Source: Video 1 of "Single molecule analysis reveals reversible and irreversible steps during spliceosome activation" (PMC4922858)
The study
The authors use multi-wavelength colocalization single-molecule fluorescence (CoSMoS) to follow spliceosome subcomplexes binding to and leaving individual pre-mRNA molecules in Saccharomyces cerevisiae whole-cell extract. No cells are filmed; RP51A pre-mRNAs are tethered to a glass slide and are not shown here.

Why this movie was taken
It is part of the two-colour experiments on U4. Extract from strain yAAH67 carries SNAPf tags on the U4/U6 proteins Prp3 and Prp4, labelled with Dy549; white spots are fluorescent U4 subcomplexes. Two separate recordings are side by side: left, low ATP (50 µM), a condition used in earlier work to block activation; right, high ATP (2 mM), which permits splicing. The yellow circle in each panel marks a tracking bead, a bright fluorescent reference for stage drift, not U4. TIRF imaging, 1 s frames every 3 s; only every third frame is kept (about 9 s apart), covering 0 to 45 min. Each field is about 20 x 20 µm. No clock is printed.

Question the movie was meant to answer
How do the number and persistence of U4 spots on the surface change over time, and do they differ between the two ATP concentrations?

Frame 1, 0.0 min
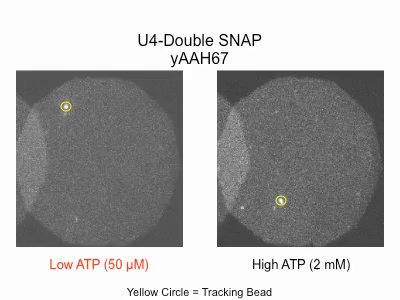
The system is yeast spliceosome assembly, rebuilt in cell extract on single RP51A pre-mRNAs tethered to glass. From other work, U1 and U2 first mark the 5′ splice site and branch site, and the U4/U6.U5 tri-snRNP then joins. Within it, U4 is base-paired to U6 and keeps it from forming the catalytic core. The helicase Brr2 spends ATP to unwind that duplex, releasing U4 together with Prp3 and Prp4, and this release is a key step of activation. Dye on Prp3 and Prp4 therefore makes a U4 particle appear as a spot when it is held at the surface and vanish when it leaves, or when its dyes bleach. Comparing 50 µM with 2 mM ATP asks whether scarce ATP lengthens U4's stay and changes how many accumulate.

At the start, almost no U4 is held in either reaction. Apart from the beads, the low-ATP surface carries about one faint spot, and the high-ATP surface one clear spot and a few faint ones. Probably most pre-mRNAs have yet to recruit a tri-snRNP, while labelled particles diffuse too fast to resolve and add to the haze. With the RNA unseen, these few spots could also be nonspecific sticking, so no ATP effect can be read yet.

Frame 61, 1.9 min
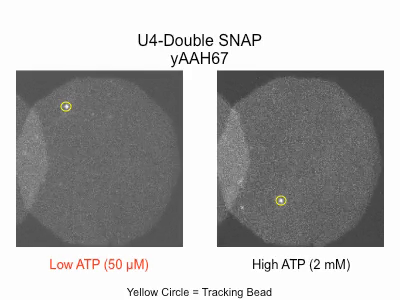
U4 is still only sampling the surface in both reactions, with arrivals and losses roughly balanced and no lasting build-up. The opening image is held unchanged until about 1.4 min, so only about half a minute of the reaction has actually been seen, and stays in this interval are shorter than the labels suggest. At high ATP several new U4 spots are present at 1.6 min, but most are gone about 20 s later, while one particle near the field's edge has stayed since the start, though it is now fainter. At low ATP the initial spot is lost and only isolated faint ones appear briefly at other sites.

Short stays could mean that a tri-snRNP docks on a pre-mRNA and falls off whole, or that U4 alone leaves during activation; U4 dye cannot separate these without a second label on U5 or another retained component. Nonspecific sticking is also possible. The high-ATP bead dims too at 1.9 min, so a focus or brightness change may hide some faint spots, and the apparent burst of departures should not be read as synchronous U4 release. Any ATP effect remains unresolved.

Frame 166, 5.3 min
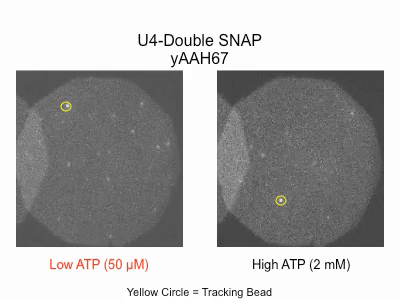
U4 is beginning to build up at low ATP, which fits tri-snRNPs reaching pre-mRNAs after a lag for U1 and U2 to bind. Until about 4 min its visits there stay mostly brief and scattered. Then at least four particles seen at 4.7 min are still at the same sites at 5.3 min, and roughly as many new ones have joined them. From other work, 50 µM ATP supports assembly up to tri-snRNP joining but hinders activation, so these particles may be complexes in which Brr2 has not yet unwound U4/U6.

At high ATP, turnover still dominates. The particle held near the edge since the start is gone by 2.5 min, several later arrivals are lost within about 30 s, and only about three clear spots remain; one of them persists from 4.7 min. Faster U4 release could explain this, but so could fewer tethered pre-mRNAs or the noisier background hiding faint spots. The difference is a first hint, and too few molecules are bound to compare lifetimes.

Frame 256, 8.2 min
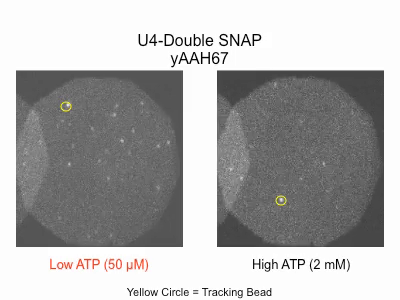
At low ATP, U4 now both accumulates and stays, as expected if tri-snRNPs keep joining pre-mRNAs while little U4 is released. At least six of the particles bound at 5.3 min remain at their sites throughout these three minutes. Others join them, one by 6.2 min and still bound, so the total rises from about a dozen to about twenty. These are probably complexes stalled before Brr2 unwinds U4/U6, though U4 alone cannot show their stage.

At high ATP, two of the three clear particles from 5.3 min are lost within about a minute, and a new one seen at 5.8 min is gone by 6.2 min. The third, near the upper right edge, falls to about half its brightness at about 5.5 min and then stays at that level, as expected if one of its two dyes bleaches while U4 remains held. Only faint particles are otherwise retained, until a few brighter arrivals at 8.2 min. Minutes-long stays at low ATP argue against fast bleaching, if illumination matched. The difference in number is now stronger, but high-ATP departures could be activation or loss of the whole tri-snRNP, and tethered RNA density remains unknown.

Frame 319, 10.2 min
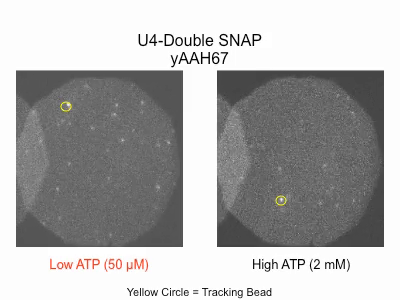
At low ATP, U4 gain has slowed and retention now dominates. At least eight particles bound at 8.2 min are still at their sites two minutes later, while a few additions, one toward the lower left and one near the upper edge, are offset by losses of faint particles, so the total stays near twenty. Tri-snRNP joining and loss may be approaching balance, or the accessible pre-mRNAs may be filling, though two minutes is too short to tell. One retained particle dims without vanishing, possibly because one of its two dyes bleached.

At high ATP, U4 keeps arriving but mostly turns over. The upper of the two particles in the bright overlap strip is lost within about a minute; another appears at 8.5 min and is gone by about 10.2 min. One faint particle just right of the centre is held almost continuously from about 8 min, at a brightness that fits a single active dye, so its apparent gaps in single views are mostly noise rather than rebinding. The dimmed upper-right-edge particle is still bound too. Several faint arrivals at 10.2 min show that binding continues, so the scarcity probably reflects short stays at least in part, whether by activation or whole tri-snRNP loss.

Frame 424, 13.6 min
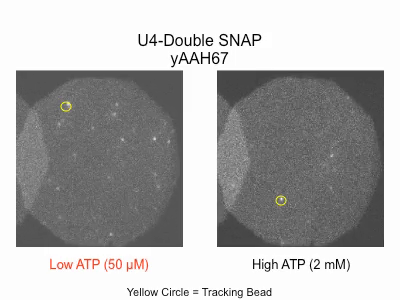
At low ATP, U4 holds near a plateau, with slow exchange around a stable bound population. More than ten of the particles seen at 10.2 min still occupy their sites 3.4 min later. A few others are lost, including one near the upper right edge, and newcomers replace them. One bright newcomer near the right edge appears only at the end. This extends the earlier hint of balance and fits tri-snRNPs mostly stalled before U4 release, with slow loss or dye bleaching offsetting new binding.

At high ATP, many U4 visits last about a minute or less. One particle stays from about 10.6 to 11.6 min and another, below the bead, from 11.2 to 12.0 min; both are gone by 12.4 min. A third, right of and below the centre, behaves differently. It has been bound since about 11.2 min, flares at 12.3 and again at 13.0 min, and is faint but still present at 13.6 min. The flares could be a second U4 particle visiting close to the first, or a dye blinking back on. The faint particles just right of centre and at the upper right edge also stay. Brief visits therefore sit beside a few long stays, and activation or whole tri-snRNP loss could explain the departures.

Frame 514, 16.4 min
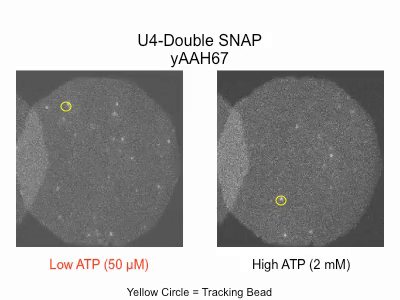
At high ATP, U4 continues to show a mixture of brief and longer stays. One particle right of centre remains from 13.6 to 16.4 min. A second below it, bound since about 11.2 min, flares again at 14.2 min and is dim by 16.4 min but not lost, a stay of over five minutes. Others pass quickly: single arrivals near this pair at 15.0 and 15.5 min are each gone by the next view, and new ones appear near the lower edge at 16.4 min. The longer stays may be tri-snRNPs that joined stably but wait before Brr2 unwinds U4/U6, or nonspecific binding, and the brief ones failed docking; U4 alone cannot sort them.

At low ATP, the bound population stays roughly level, with more than a dozen particles from 13.6 min retained. Exchange continues: the bright newcomer near the right edge is gone by 15.5 min, while one left of the bead, seen by 14.5 min, remains. Low ATP thus does not hold every U4; the contrast lies in how many are retained.

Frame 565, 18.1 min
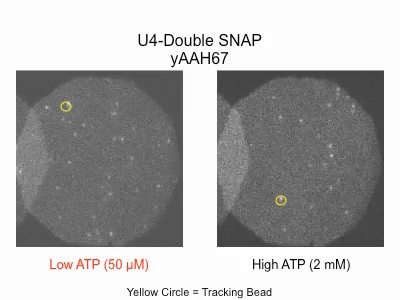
At high ATP, more U4 is now bound at once: about a dozen particles at 18.1 min, against roughly half that clearly seen at 16.4 min. Arrivals are outpacing losses, and some newcomers stay. One near the upper right has been bound since 17.2 min and another toward the lower right since about 17.3 min, while one beside the bead, seen at 17.8 min, is gone by 18.1 min. The particle right of centre has now stayed about 4.5 min. One site near the lower edge loses U4 at about 17 min and regains it within half a minute, suggesting repeated tri-snRNP docking on the same pre-mRNA, though blinking or focus could mimic this. Its neighbour is also lost, but the U4 that arrives there at 17.8 min sits about 0.7 µm away, so that one is probably on a different RNA.

At low ATP, nearly all bound particles are retained and a few join, one in the overlap strip, so slow exchange continues. The contrast in number has narrowed for now, showing that the earlier near-empty high-ATP surface was not simply due to very few binding sites. Whether U4 release catches up remains to be seen.

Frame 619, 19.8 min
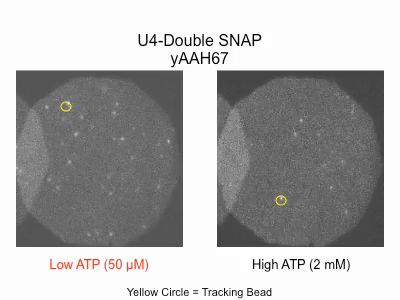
At high ATP, U4 release or loss catches up with arrival: about a dozen or more bound particles at 18.1 min fall to roughly half as many clear ones at 19.8 min. Even long-held U4 departs. The close pair right of centre loses its lower member, held since 13.6 min, by 19.5 min, ending a stay of almost six minutes, and its upper, a recent arrival, by 19.8 min. The upper-right particle bound since 17.2 min is also gone by 19.8 min. These late departures could be tri-snRNPs that finally activated after a pause, but whole-complex loss or bleaching would look the same. Binding continues: one newcomer in the upper central region stays from 18.9 min, while another near the centre appears only at about 19.4 min. A very bright object in the overlap strip at 19.2 min is probably a drifting aggregate.

At low ATP, nearly every bound particle is retained and a few join, one near the left-centre and one near the bead, so about twenty-five are now held. The difference in U4 number, narrowed at 18.1 min, has widened again.

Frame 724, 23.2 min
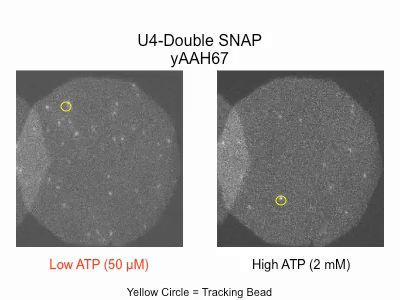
At low ATP, most tri-snRNPs still appear to hold U4, while a minority exchanges. More than twenty particles from 19.8 min keep their sites. The one right and below the bead disappears, and another near the field's left-centre fades almost to background, which could be loss or bleaching of one dye. Newcomers below the bead, at the upper right, lower right and toward the lower left more than offset these, so the number creeps up to nearly thirty. After the level stretch from about 8 to 16 min, tri-snRNP joining is again slightly outpacing U4 loss.

At high ATP, U4 keeps arriving but only a few particles are retained. A cluster of arrivals around the upper centre at 20.9 min is mostly gone by 21.5 min, and a bright one below the bead is seen only at about 21.7 to 22 min. An upper-central particle stays from about 20.0 to 22.2 min. Two toward the lower right persist throughout, one since about 17.3 min and the other, fainter, since about 11.2 min, so pauses of many minutes recur without a large pool building up. One upper-central site regains U4 after gaps, suggesting redocking, or blinking. The fates behind these departures remain ambiguous: U4 release during activation or whole tri-snRNP loss.

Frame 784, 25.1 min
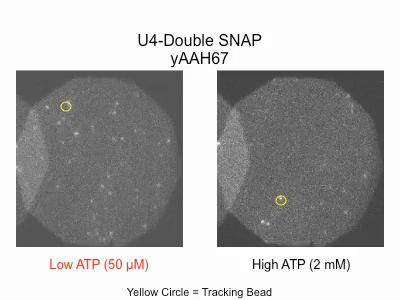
At high ATP, U4 continues to bind and leave without building up. Of the two upper-central particles seen at 23.2 min, one is gone by 23.8 min and the other is by then too faint to follow view by view. One toward the right lasts until about 24.5 min but is lost by 24.8 min. New U4 replaces them: a bright particle at the far side of the overlap strip remains from 24.1 min, and one below and left of the bead, seen at 24.8 min, has a close neighbour by 25.1 min. Because they arrive separately and are resolved from each other, the pair probably reflects two pre-mRNAs. The two lower-right particles persist, one for almost eight minutes and the fainter for about fourteen, so even ample ATP does not make every bound U4 leave promptly. These may be tri-snRNPs slow to activate, or nonspecific binding.

At low ATP, nearly all particles remain bound. The one near the upper right edge is lost after 24.5 min, while newcomers below and right of the centre stay. Gains slightly exceed losses, so the held population is near thirty and shows no sign of declining.

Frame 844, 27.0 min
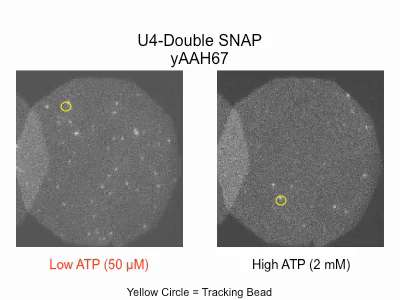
At high ATP, U4 still turns over much faster than at low ATP. Both members of the close pair below and left of the bead are gone by 25.7 min, and the far-side overlap-strip particle is lost between 26.7 and 27.0 min, after almost three minutes. A bright arrival in the upper left is seen only at 26.1 min, too brief to distinguish a failed docking from a passing aggregate. Just above and left of the bead, U4 is present at 25.7 min, undetected at 26.1 min and back by 26.7 min, suggesting redocking, or blinking. The faint particle right of and below the centre, held since about 11.2 min, is lost at about 26.7 min. One near the right edge, bound since about 22 min, stays throughout; a lower-right one persists as another appears beside it.

At low ATP, nearly all particles are retained, and newcomers right of centre, right of the bead and toward the lower left lift the total to a little above thirty. Tri-snRNP joining therefore still outpaces U4 loss. A right-of-centre site brightens strongly by 27.0 min, possibly from a second U4 particle or an aggregate.

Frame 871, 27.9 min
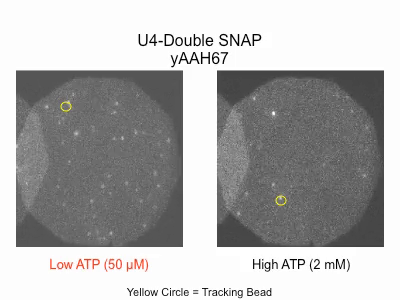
At high ATP, much U4 turns over within tens of seconds. The brighter lower-right newcomer is gone by 27.4 min, and its longer-held neighbour, bound for about ten minutes, can no longer be made out from about 27.5 min; U4 release, whole-complex loss and bleaching are all possible. A burst of arrivals follows at 27.6 min. The one near the centre is gone by the next view and one in the upper centre by 27.9 min, while one at the lower left edge and one at the upper left, seen from 27.8 min, are still bound. An exceptionally bright object appears in the upper left at 27.9 min, probably an aggregate or several particles rather than one tri-snRNP. Such short visits suggest failed docking, though rapid activation could look the same.

At low ATP, nearly all particles keep their sites and the total stays slightly above thirty. The site right of centre that brightened at 27.0 min is dimmer by 27.9 min but still occupied, so part of what was added there may have left or bleached while at least one U4 particle stays.

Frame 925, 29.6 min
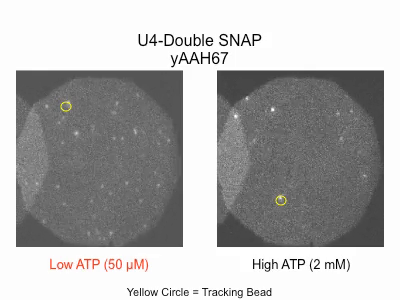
At high ATP, U4 keeps visiting, with little of it retained. The upper-left particle is gone by 28.2 min, while the lower-left-edge one and the one just above the bead are lost by 28.5 min. Newcomers fare no better: one beside the bead lasts from 28.5 to 29.0 min, and a bright one near the centre is seen only at 29.0 min. Two bright arrivals at the upper left edge appear only at 29.6 min. The right-edge particle is the clearest exception, now held for almost eight minutes; it may be a tri-snRNP slow to activate, or nonspecific binding.

The exceptionally bright object persists but shifts by about 0.4 µm between 28.7 and 29.0 min while the bead stays put, which favours a loosely stuck aggregate over U4 on one tethered pre-mRNA.

At low ATP, nearly all particles keep their sites. Losses near the right edge and below the centre are partly offset by arrivals at the upper right edge and lower left, so U4 stays near thirty bound particles, as expected if most complexes have not released it.

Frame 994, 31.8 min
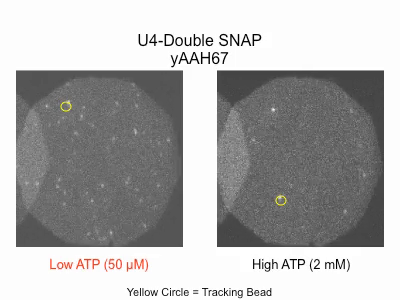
At high ATP, U4 continues to visit and leave, with few particles bound at once. Of the two upper-left-edge arrivals, the outer is gone by 30.0 min. The other dims sharply by 30.4 min, stays faint until 31.5 min and is lost by 31.8 min. That sequence fits one dye bleaching before the particle leaves or its remaining dye fails. Right of the centre, U4 is seen until 30.4 min, undetected at 30.7 min, back as a close pair at about 31 min and gone by 31.5 min. Redocking and a second nearby pre-mRNA are both possible, as is blinking. The right-edge particle has now stayed about ten minutes, though it is fainter. At 31.8 min U4 reaches the lower right, at the same site that held a particle for ten minutes until 27.4 min. After more than four dark minutes this favours a new tri-snRNP docking on the same pre-mRNA over blinking.

At low ATP, most particles remain, and arrivals right of the bead and along the upper edge exceed losses, bringing the total to about thirty-five. A bright one below the bead dims by 30.4 min but stays, probably having lost a dye or a second particle. Retained tri-snRNPs still dominate, as expected if U4 release is hindered.

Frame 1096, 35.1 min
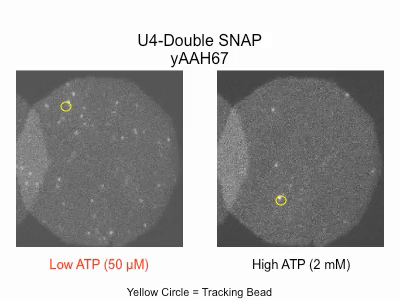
At high ATP, U4 keeps turning over, with one longer stay standing out. The lower-right particle is gone by 32.5 min, and two others arrive, left of centre and near the lower edge. The lower-edge one remains until about 34 min and leaves by 34.6 min, as does a neighbour seen only at 34.0 min. The left-of-centre particle is still bound after more than two minutes, perhaps a tri-snRNP that docked stably but has yet to activate. The right-edge particle leaves at about 32.2 min after ten minutes, and the dim upper-right-edge one at about 34.2 min after some thirty minutes, so long stays do end. Fresh arrivals near the right margin at 35.1 min show that labelled U4 remains available, so depletion does not explain the sparse surface. The probable aggregate dims, brightens and dims again, so its intensity does not count U4 molecules.

At low ATP, most particles keep their sites. Some below the centre are lost and the cluster to their right dims but stays, while U4 appears above the bead by 34.6 min and in the overlap strip, leaving the number slightly above thirty. This plateau fits stalled complexes with slow exchange, although loss of whole tri-snRNPs and bleaching remain unseparated from U4 release.

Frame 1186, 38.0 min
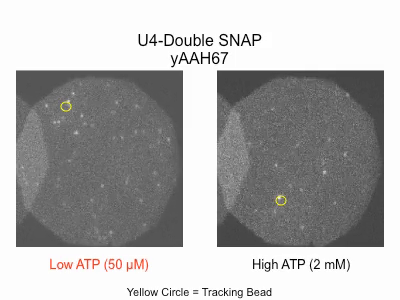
At high ATP, U4 arrivals outpace losses again late in the interval, showing that labelled tri-snRNP and usable binding sites both remain. Few particles are bound until 37.0 min; then two appear right of centre and one at the lower right by 37.5 min, all still held at 38.0 min, when fainter arrivals join them near the lower edge and right of the bead. Others come and go: one at the lower left edge stays from 35.6 to 37.0 min, and one at the upper edge from 36.1 to 37.5 min. The left-of-centre particle has now stayed about five minutes, perhaps a tri-snRNP that joined stably but has not activated, or nonspecific binding. The probable aggregate fades without fully disappearing.

At low ATP, nearly all particles keep their sites. Losses in the overlap strip and lower left are balanced or slightly exceeded by gains, such as the close pair below the bead, so the number stays slightly above thirty. The retained pool still dominates, with U4 release, whole-complex loss or bleaching all possible for those losses.

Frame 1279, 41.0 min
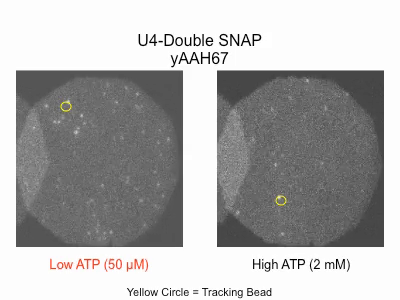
At high ATP, U4 turns over again and the late rise does not last. Of the two particles right of centre, both are fading or lost by 39.0 min; the lower-right one is gone too. Arrivals at the upper right and lower right at 39.0 min are absent by 39.5 min, and one near the upper edge lasts only from 40.0 to 40.4 min. Fresh arrivals at 41.0 min, near the overlap strip and along the lower and upper edges, show that binding continues. The left-of-centre particle has now stayed about eight minutes, so it is either very slow to activate or nonspecifically bound; bleaching clearly need not be quick.

At low ATP, nearly all particles keep their sites and gains slightly exceed losses, with about thirty-five now bound. The one just above the bead leaves by 39.5 min, but U4 gathers at the lower edge and, by 40.0 min, near the upper right edge. Tri-snRNPs can therefore still join while most probably retain U4.

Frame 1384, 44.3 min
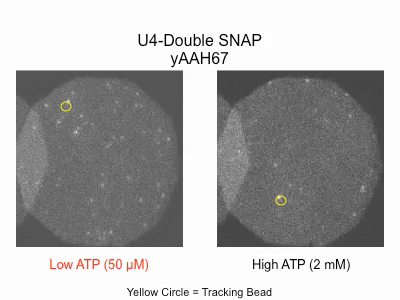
By the end of the recording, tri-snRNPs are still joining in both reactions, and the main contrast is how long U4 is held. At low ATP, most particles keep their sites, including most of the lower-edge group. A few are lost near the upper edge and elsewhere, while a faint close pair appears near the centre by 44.3 min, so the number stays slightly above thirty.

At high ATP, turnover continues. The particles at the lower edge and the lower end of the overlap strip are gone by 41.5 min, and one in the upper right is seen only at 43.8 min. Yet some U4 stays: an upper-edge particle lasts from about 41.5 min, a bright lower-right one from about 42.8 min, and the left-of-centre one for almost twelve minutes, most likely nonspecific or a stalled complex.

Overall, this fits scarce ATP hindering Brr2-driven U4 release. Telling that release from whole tri-snRNP loss would need a second label on a retained component, along with the RNA positions.

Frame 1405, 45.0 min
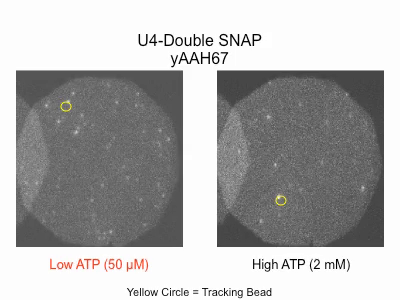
At the end of the recording, U4 still exchanges within tens of seconds at high ATP but is mostly held at low ATP. At high ATP, the particle near the lower-right edge is gone by 44.7 min and one at the upper edge is nearly lost by 44.8 min, while another in the upper right fades by 45.0 min. A bright arrival right of the bead is seen only at 44.8 min, a visit that could be failed docking or very rapid activation. Two more, at the upper left and below and left of the bead, appear only at 45.0 min, so labelled U4 and binding sites are not exhausted and their later fate is unseen. The bright lower-right particle stays, as does the left-of-centre one, now for about twelve minutes.

At low ATP, about thirty particles keep their sites. The faint central pair nearly fades, while a right-edge particle strengthens from 44.8 min, perhaps through a second arrival or a focus change. The plateau therefore holds, consistent with hindered U4 release.

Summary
In the tri-snRNP, U4 is base-paired to U6 and keeps it inactive. From other work, the tri-snRNP joins pre-mRNA already marked by U1 and U2, then Brr2 spends ATP to unwind U4/U6 and release U4; yeast extract at 50 µM ATP builds the pre-activation B complex, while 2 mM ATP lets it proceed to activation [PMC4381053]. Dye on Prp3 and Prp4 shows U4 only while it is held at the surface.

Both reactions begin almost empty. At low ATP, U4 visits are brief until about 4 min, then particles accumulate to roughly a dozen by 5.3 min and about twenty by 8.2 min. The number is level until about 16 min, then climbs slowly to about twenty-five at 19.8 min and thirty at 25 to 27 min, and fluctuates between about thirty and thirty-five to 45 min. Many sites remain occupied for tens of minutes while others exchange slowly, probably because tri-snRNPs join but rarely release U4.

At high ATP, U4 keeps arriving, and most visits last seconds to a few minutes. Fewer than ten particles are clearly bound in most views, with a temporary rise to a dozen or more at 18.1 min that falls back by 19.8 min. A minority, several of them faint, stay for ten minutes or more. Arrivals continue to 45.0 min.

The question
The movie answers the descriptive question clearly: U4 is more abundant and more persistent at low ATP. Among stays seen in at least two views, the median is about 4 to 5 min at low ATP and about 1 min at high ATP; about a third last over ten minutes at low ATP, against under a tenth at high ATP. The low-ATP rise shows at 5.3 and 8.2 min, and the contrast is plain at 13.6, 25.1, 31.8 and 45.0 min. Bleaching and the end of the recording cut some stays short, and the noisier high-ATP background hides some faint spots, but neither is likely to create a contrast this large.

It answers the mechanism only partly. Release of U4 during activation, loss of the whole tri-snRNP and bleaching look alike here. The study's companion U4/U5 movie helps: at high ATP, U5 spots accumulate to about three times the U4 number. That favours U4 leaving while U5 stays, although the two labels may not be detected equally well. There is one field per condition here, the RNAs are unseen and their density is unknown.

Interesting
1. Some high-ATP sites lose and regain U4. The clearest is at the lower right: held from 17 to 27.4 min, dark for over four minutes, and occupied again at 31.8 min at the same position. One near the lower edge does so at about 17 min. One pre-mRNA may recruit tri-snRNPs repeatedly. I am moderately sure for the lower-right site; blinking, focus or neighbouring RNAs could explain others. Mapping the RNAs and comparing re-occupancy with RNA-free positions would test it.

2. High-ATP stays vary widely, from one view to almost six minutes (13.6 to 19.5 min), about ten minutes for the right-edge and lower-right particles, over twelve for the left-of-centre particle and about thirty for a dim one near the upper right edge. The last fell to half brightness at 5.5 min and then held, as if one of two dyes bleached. This could reflect failed docking, prompt activation, stalled complexes and nonspecific binding. The spread is clear; the classes are a guess. Labelling U5 or a Prp19-complex protein alongside U4, with RNA-free controls, would separate them.

3. At low ATP, U4 accumulates after a lag, rises fast, pauses and then keeps rising slowly until about 27 min. The lag is about four minutes on the labels but nearer three in the recording, because the opening image is held for about 1.4 min. U1 and U2 binding may set the lag, and loss of whole tri-snRNPs the exchange. I am fairly sure of the kinetics, not the causes. Pre-assembling U1 and U2, labelling U5 and varying laser exposure would test them.

